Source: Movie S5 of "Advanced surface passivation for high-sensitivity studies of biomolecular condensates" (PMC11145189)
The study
The authors develop a glass coating, self-assembled Pluronic F127, for work on phase-separated protein droplets (condensates) reconstituted from purified proteins, and use it for single-molecule imaging. There are no cells here.

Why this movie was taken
It follows single polySIM molecules in condensates made of two engineered multivalent proteins, polySUMO and polySIM, held on the coated glass by biotin-NeutrAvidin anchors. For tracking, 0.1% of polySIM carries the dye Atto 647N. Imaging is by inclined-sheet (HILO) illumination at 50 Hz (20 ms per image); the first 100 images were discarded so that only newly entered molecules were analysed. Spots were linked into tracks by software (TrackMate). This movie shows only tracks classed as immobile (average velocity below 3 µm/s); a companion movie shows the mobile ones. Green marks appear to be the tracks and blue the fluorescence image, but the caption does not state the colours. One panel; no clock or scale bar is visible in the two frames checked. The caption gives playback as ten times actual speed.

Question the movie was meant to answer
Where within the condensates are the polySIM molecules classed as immobile found?

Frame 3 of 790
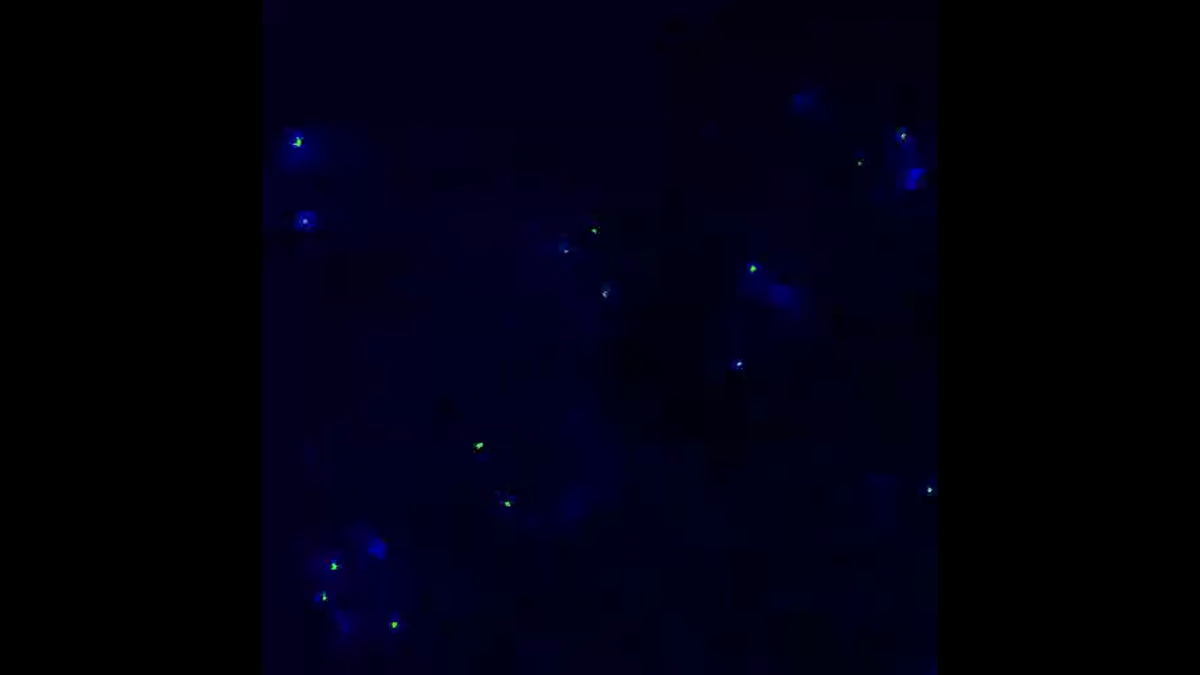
Two engineered proteins, polySUMO and polySIM, build these droplets: each carries repeats of one partner of a weak binding pair, the SUMO domain or the short SUMO-interacting motif. In other work, a single SUMO-SIM contact is weak and short-lived, but many per chain crosslink the proteins into a dense liquid in which molecules keep swapping partners and exchanging with the surrounding solution. Biotin-NeutrAvidin anchors hold the droplets on otherwise passivated glass. With one polySIM in a thousand dyed, and the earlier molecules discarded, the experiment asks where newly entered polySIM stays almost still. The cutoff of 3 µm/s means under about 60 nm per 20 ms image on average, so "immobile" can include slow or confined motion as well as true binding.

About fifteen polySIM molecules are already marked as immobile, each with a compact track that stays near one point, as expected if it is held by a dense network or stuck at an interface or anchor. Several blurred patches of fluorescence carry no track; these are probably polySIM that is out of focus or moving too fast for this class. The sparse dye does not outline the droplets, so tracks cannot yet be assigned to droplet interior, rim or bare glass; their accumulation will have to show that.

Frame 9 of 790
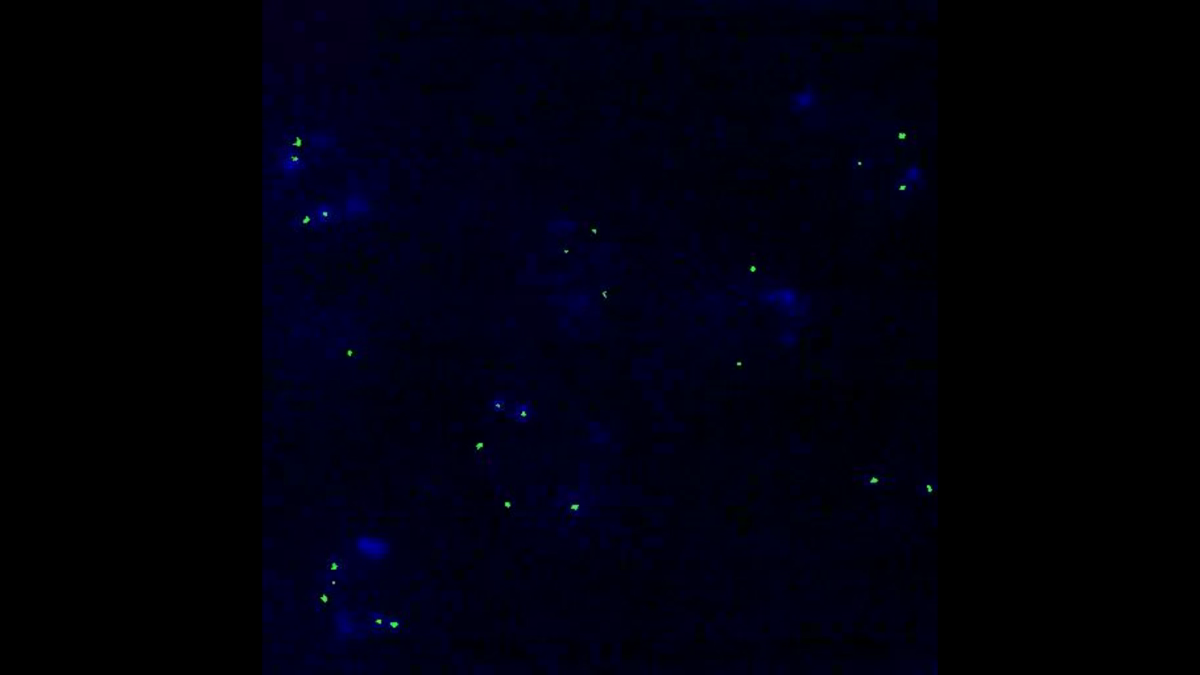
Labelled polySIM keeps stopping at new places: the marked stops rise from about fifteen to about twenty-five, each still compact. The marks are a running record rather than a census of molecules now held. One molecule far from the others lights up, stays put for a few frames and then goes dark while its track remains. Unbinding and leaving, bleaching or blinking of the dye could each end the signal, so this does not give a binding time. The earlier count of fifteen should likewise be read as stops so far.

Several new stops lie beside old ones, including in the lower-left group, which hints that polySIM is being retained in particular droplets, though random landings could still look this way. Some untracked blurs persist in nearly the same places while changing shape. They fit polySIM moving within a droplet or out of focus better than molecules simply passing through solution. Interior and rim cannot yet be separated.

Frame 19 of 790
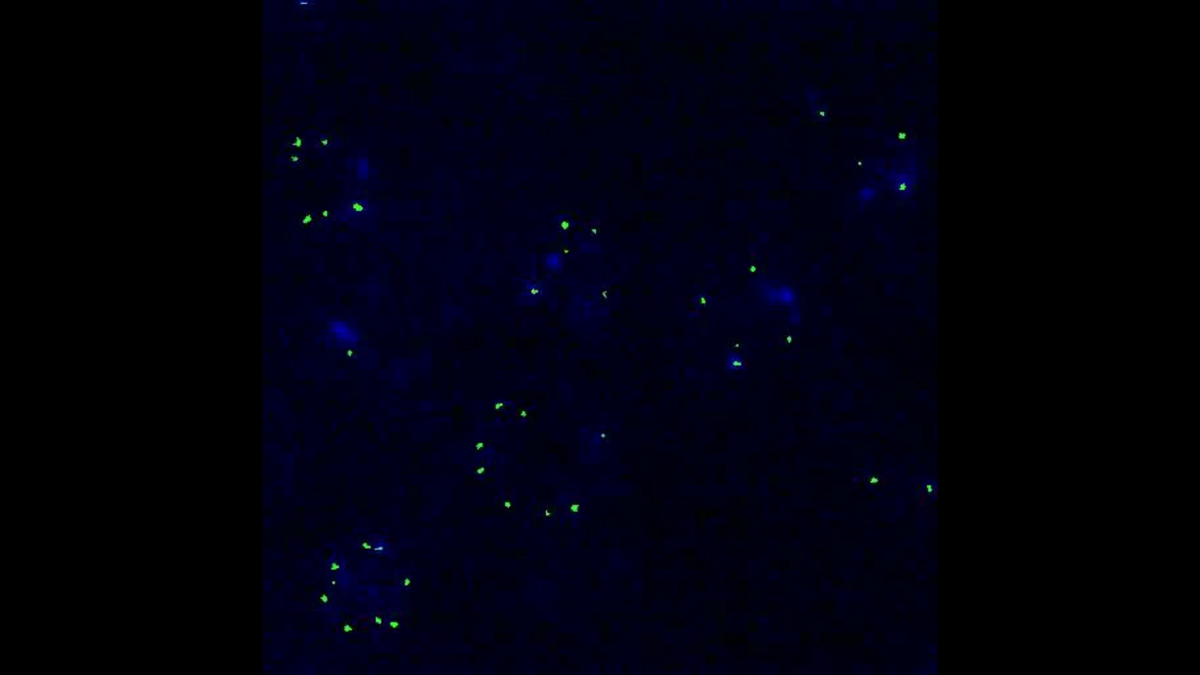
Newly entered polySIM appears to be stopping preferentially at droplet edges. The recorded stops rise from about twenty-five to about forty, and the additions in the lower-left group turn an open arc into a nearly closed ring with an empty middle. A larger arc is filling in above and to its right, and shorter arcs suggest other droplets. Random landings now look less likely, although the droplet outlines are still inferred from the tracks alone.

At several sites, an untracked blur came before a compact spot with a track. PolySIM may have been moving there before it was held, or it may have come into focus; compression could also sharpen a spot late. Some earlier blurs may therefore be molecules about to stop.

PolySIM is probably held by SUMO sites or slow network rearrangement at the interface, or by anchors where the droplet edge meets the glass. The empty middle need not lack polySIM, since faster molecules are excluded here.

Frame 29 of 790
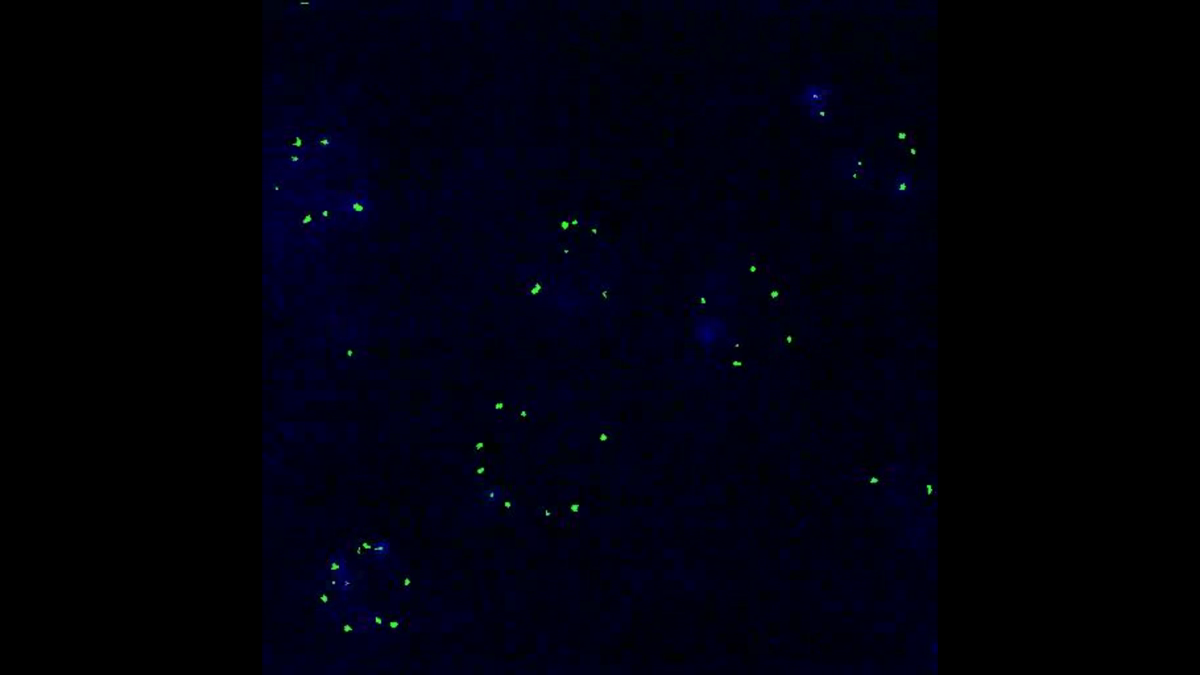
PolySIM keeps stopping at what look like droplet rims: recorded stops rise from about forty to about fifty, mostly extending existing arcs. One fills a gap in the larger ring above the lower-left one, and others give the groups on the right more rounded outlines. The rim is not exclusive, though: within the lower-left ring, a new stop lies well inside the inferred edge, so polySIM can also slow there or be held at the glass beneath the droplet.

In the right-middle group, a broad, untracked blur becomes a compact, tracked spot almost at once, then goes dark. This fits a moving polySIM being captured at the edge, or simply coming into focus. The long-lived blur at the left instead vanishes without a track, so not every blur precedes a stop. Fluorescence persists at a few tracked sites, notably atop the lower-left ring, suggesting longer retention there, though one molecule replacing another would look similar.

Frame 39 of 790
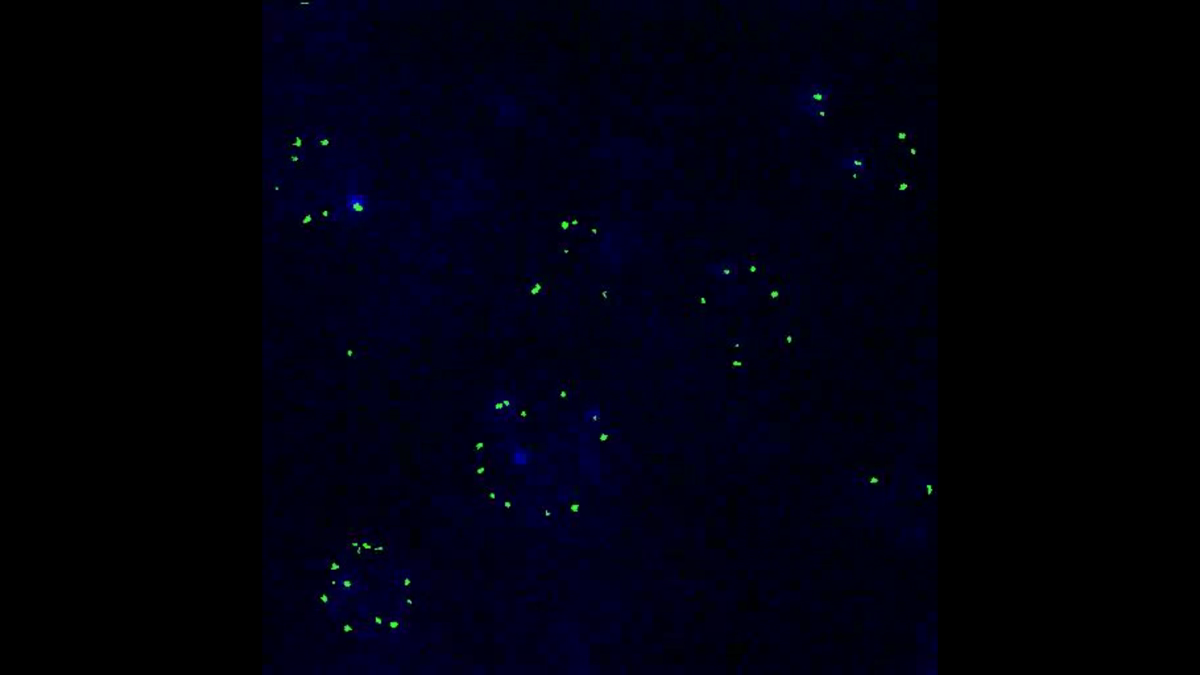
PolySIM is still stopping mainly at droplet edges. Recorded stops rise from about fifty to about fifty-six, and nearly all lie in existing groups. Two close much of the open upper-right side of the large ring, and others extend the lower-left and right-middle rims. This continued filling of gaps makes a rim preference more convincing.

Inside the large ring, a blur appears late in the interval and shifts without being recorded as a stop. The companion movie of the mobile class, made from the same images, draws a winding track through this spot at the same frames. The empty middle therefore does contain polySIM, but polySIM that keeps moving. A blur in the right-middle group vanishes without either kind of track.

Retention also varies. Some new rim stops go dark within a few frames, whereas one polySIM at the upper right stays lit while its track grows. The stop inside the lower-left ring also lengthens its track, so holding is not confined to the edge. An older site in the left group dims and then brightens, perhaps through a new arrival, dye blinking or a change of focus.

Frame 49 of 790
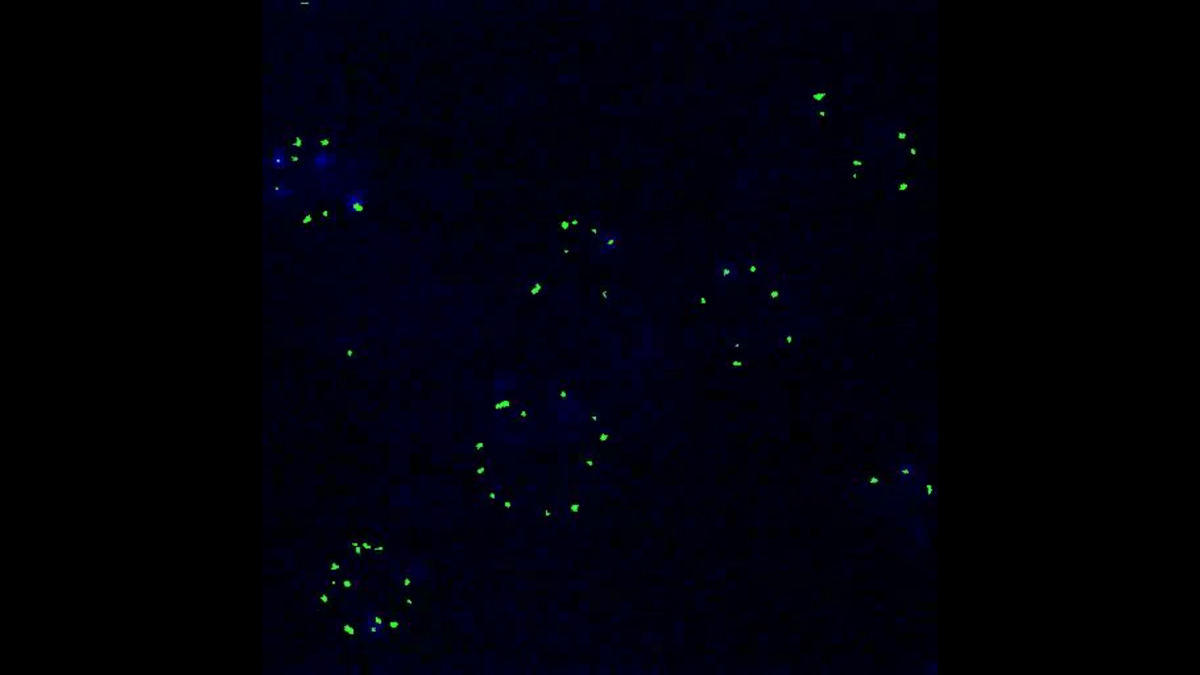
PolySIM is still being caught mainly at the inferred droplet rims: recorded stops rise from about fifty-six to about sixty, all in existing groups. One forms just inside the large ring's right side after a blur there turns compact, and it lasts only a few frames. At the lower right, another stop joins two earlier ones in a shallow arc, tentatively the edge of a further droplet.

In the upper-middle group, a diffuse patch tightens into a compact spot and then gains a track, which fits mobile polySIM slowing at the edge or entering focus. On the large ring's upper-left rim, two neighbouring stops become one elongated track before the signal fades. This could be polySIM creeping along the interface, a second capture close by, or localisation error.

One polySIM site in the left group stays lit throughout, suggesting longer holding. A site in the right-middle rim goes dark and relights, through rebinding by another molecule or dye blinking. The mobile molecule inside the large ring disappears without becoming a recorded stop, so polySIM can cross the interior without being held.

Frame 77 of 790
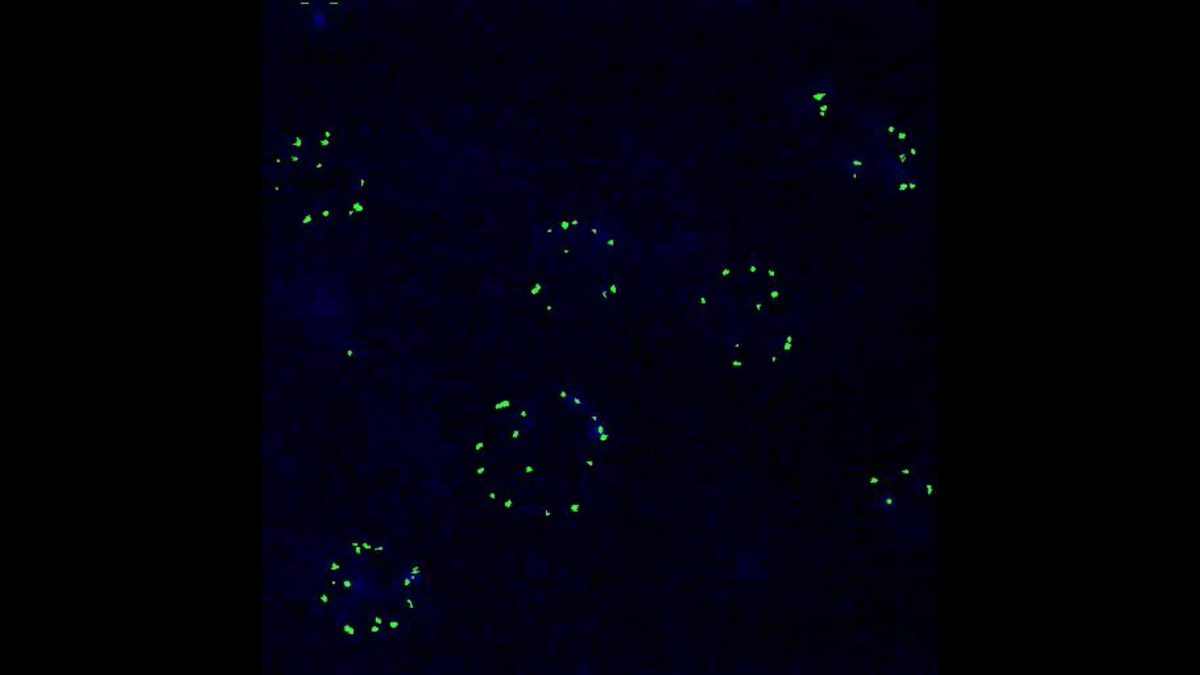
Droplet edges still capture most of the polySIM that stops: recorded stops rise from about sixty to just over eighty, nearly all in existing groups. New stops round out the upper-middle, right-middle and left outlines, and one below the shallow lower-right arc supports another droplet there.

The large ring's middle now catches one. A blur moves across the interior, and the companion movie of mobile molecules draws tracks along its path; a compact, tracked spot then appears where the blur was last seen and soon goes dark. This is probably one mobile polySIM that slowed briefly, perhaps in a denser part of the network or at the glass below, though a second molecule could give the same sequence. Another stop forms about halfway between the centre and the upper-left rim, and the right-middle and left groups each gain one deep inside, so immobility is enriched at rims but not exclusive to them.

On the large ring's right rim, a blur precedes a tracked spot that remains lit through about the second half of the interval, suggesting longer retention than in the interior, although replacement by another molecule is possible. Beside the isolated old stop, a blur lingers and vanishes untracked, perhaps polySIM out of focus.

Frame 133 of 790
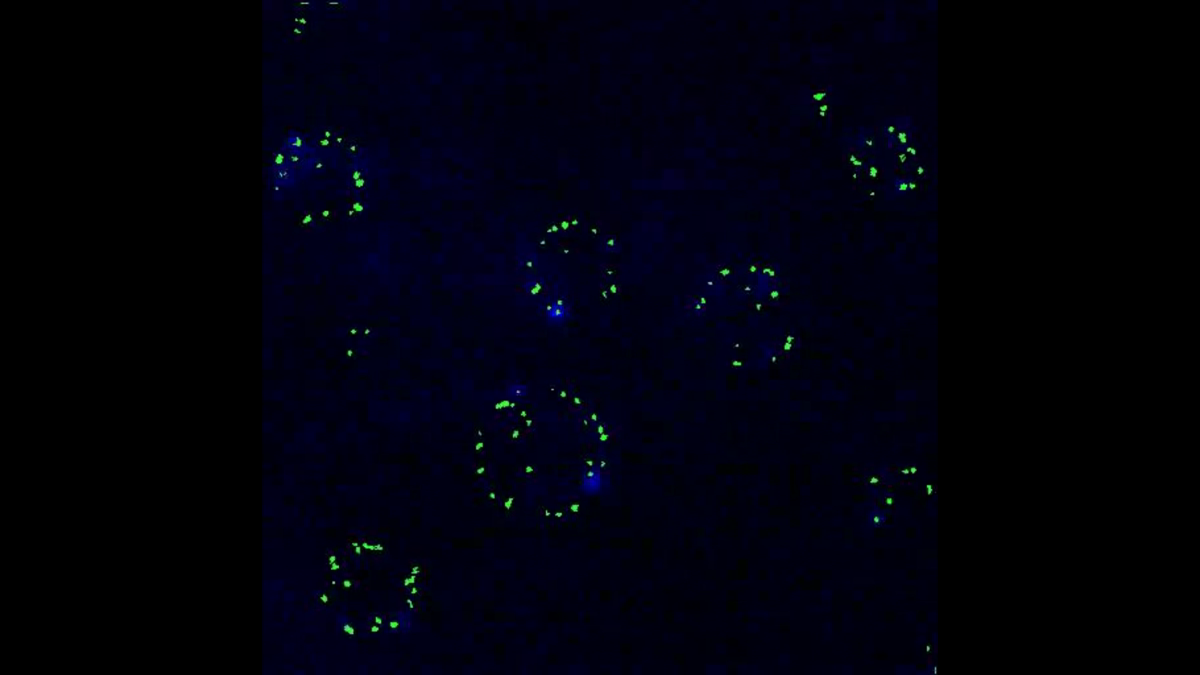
PolySIM still stops mostly at the droplet edges, which now outline several nearly complete rings. More than thirty stops have been added, taking the record past one hundred. In the large ring, new ones close gaps at the top and fill the left, right and bottom. Only about four of its roughly 25 stops lie well inside, although the inner three-quarters of the radius covers over half the area, so an even spread looks unlikely. Untracked blurs appear at several interior positions there, and the companion movie of mobile molecules already fills that interior with tracks: polySIM is plentiful in the middle but moves too fast for this class. The upper-right droplet is less clear-cut: one new stop lies inside its rim.

The long-isolated stop gains two neighbours, so it may mark a small droplet rather than a chance landing. New clusters also begin at the top-left and bottom-right corners.

At the bottom of the upper-middle ring, fluorescence appears, goes dark, then returns beside the first stop and persists. Repeated capture at a favourable edge site is possible, as is dye blinking.

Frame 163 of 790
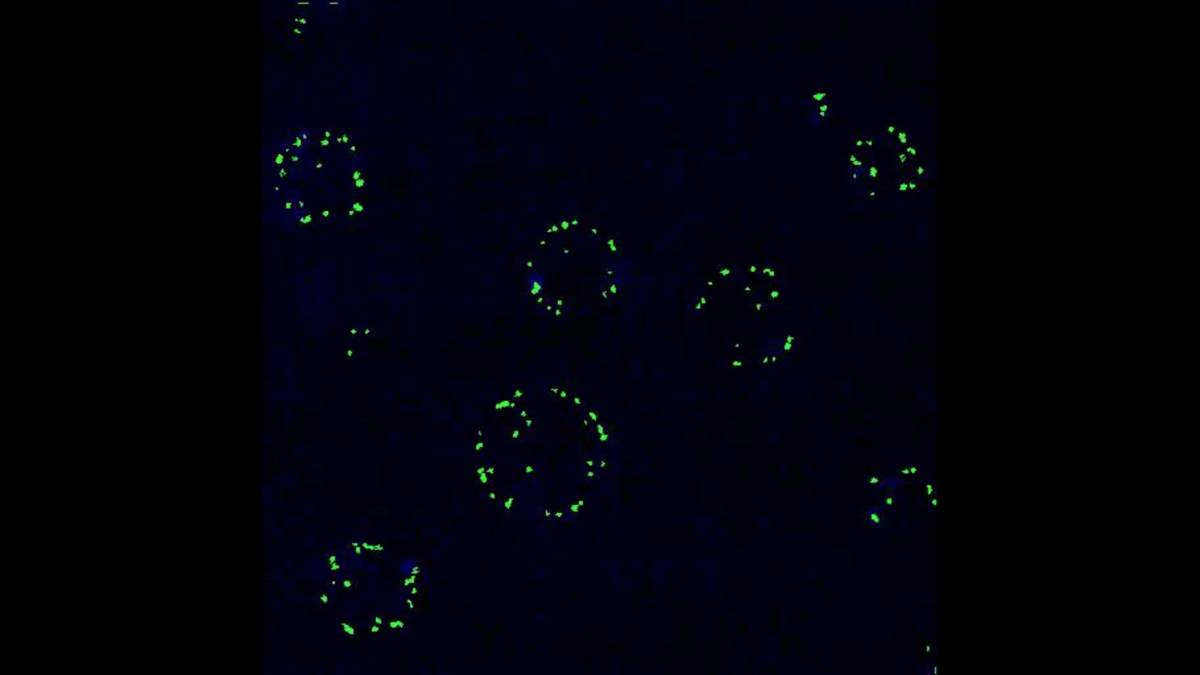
Newly entered polySIM keeps stopping around the droplet edges, now at partly reused places: a dozen or so separate stops are added, none of them deep inside a droplet, while several older ones grow. In the left droplet, diffuse signal along the lower-left and bottom edge is quickly followed by two new stops near the lower-left rim, one slightly inside; the bottom blur vanishes without a separate stop, and the companion movie draws it as a mobile molecule. The large ring gains a pair at its left edge, again one just inside, but none near its centre.

On the upper-middle droplet's left rim, an old site relights late and its track grows. A second capture nearby is plausible, perhaps where binding sites or anchors are favourable, though dye recovery remains possible.

The selection for new arrivals might be expected to create rings by itself, since polySIM from solution meets the edge first and some may bleach on the way in. That is not enough here: in the companion movie, newly entered mobile polySIM has already tracked through the middle of the large droplet. Entry is therefore not confined to the edge; holding mostly is.

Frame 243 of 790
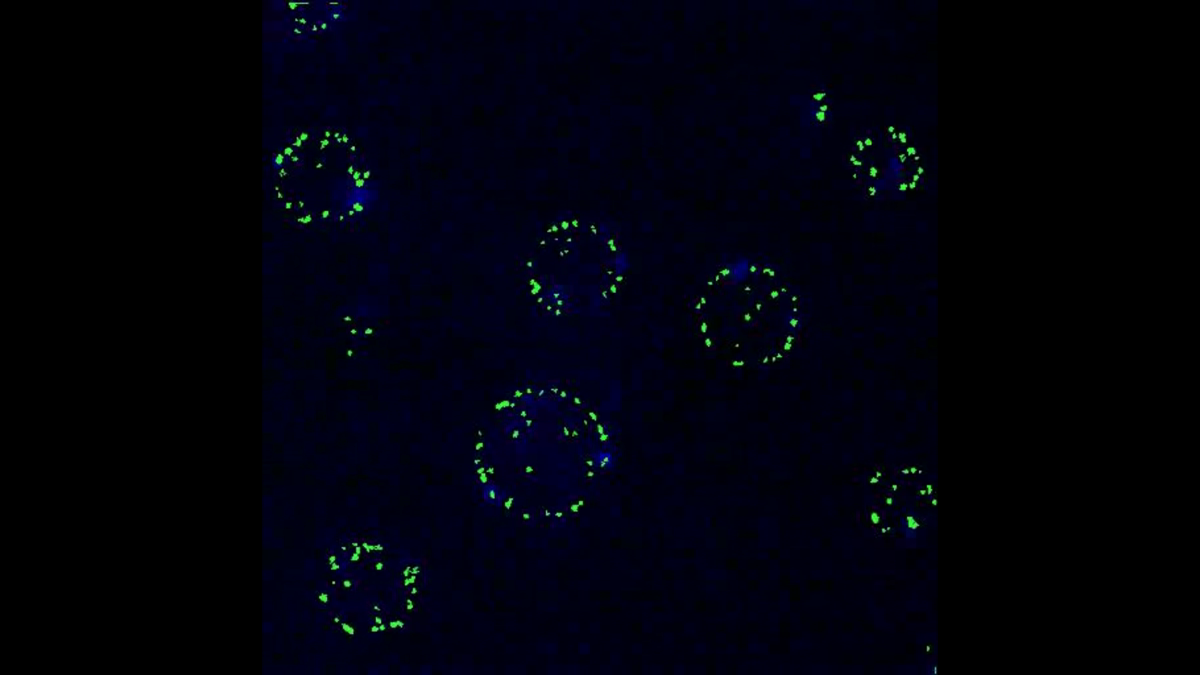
PolySIM keeps stopping where the droplets appear to end, adding more than forty stops. New captures close the top of the large ring and both sides of the right-middle one, while the lower-right and top-left groups now curve into convincing droplet outlines. New stops fall on the same circles as old ones, so the anchored droplets are neither drifting nor growing appreciably. The small left group gains a fourth stop but still traces no clear ring.

Along the right-middle droplet's left rim, one stop is followed by an elongated blur along the edge and then by a second stop higher up. The companion movie draws a mobile track along this stretch of rim just before the second stop, so polySIM moved along the edge and was probably then captured. Whether it was the molecule from the first stop cannot be told.

In the same droplet, an interior blur precedes a stop almost at its centre, and the large ring gains two interior stops. New arrivals therefore reach the middle and can occasionally be held there, which rules out limited penetration as the main cause of the rings.

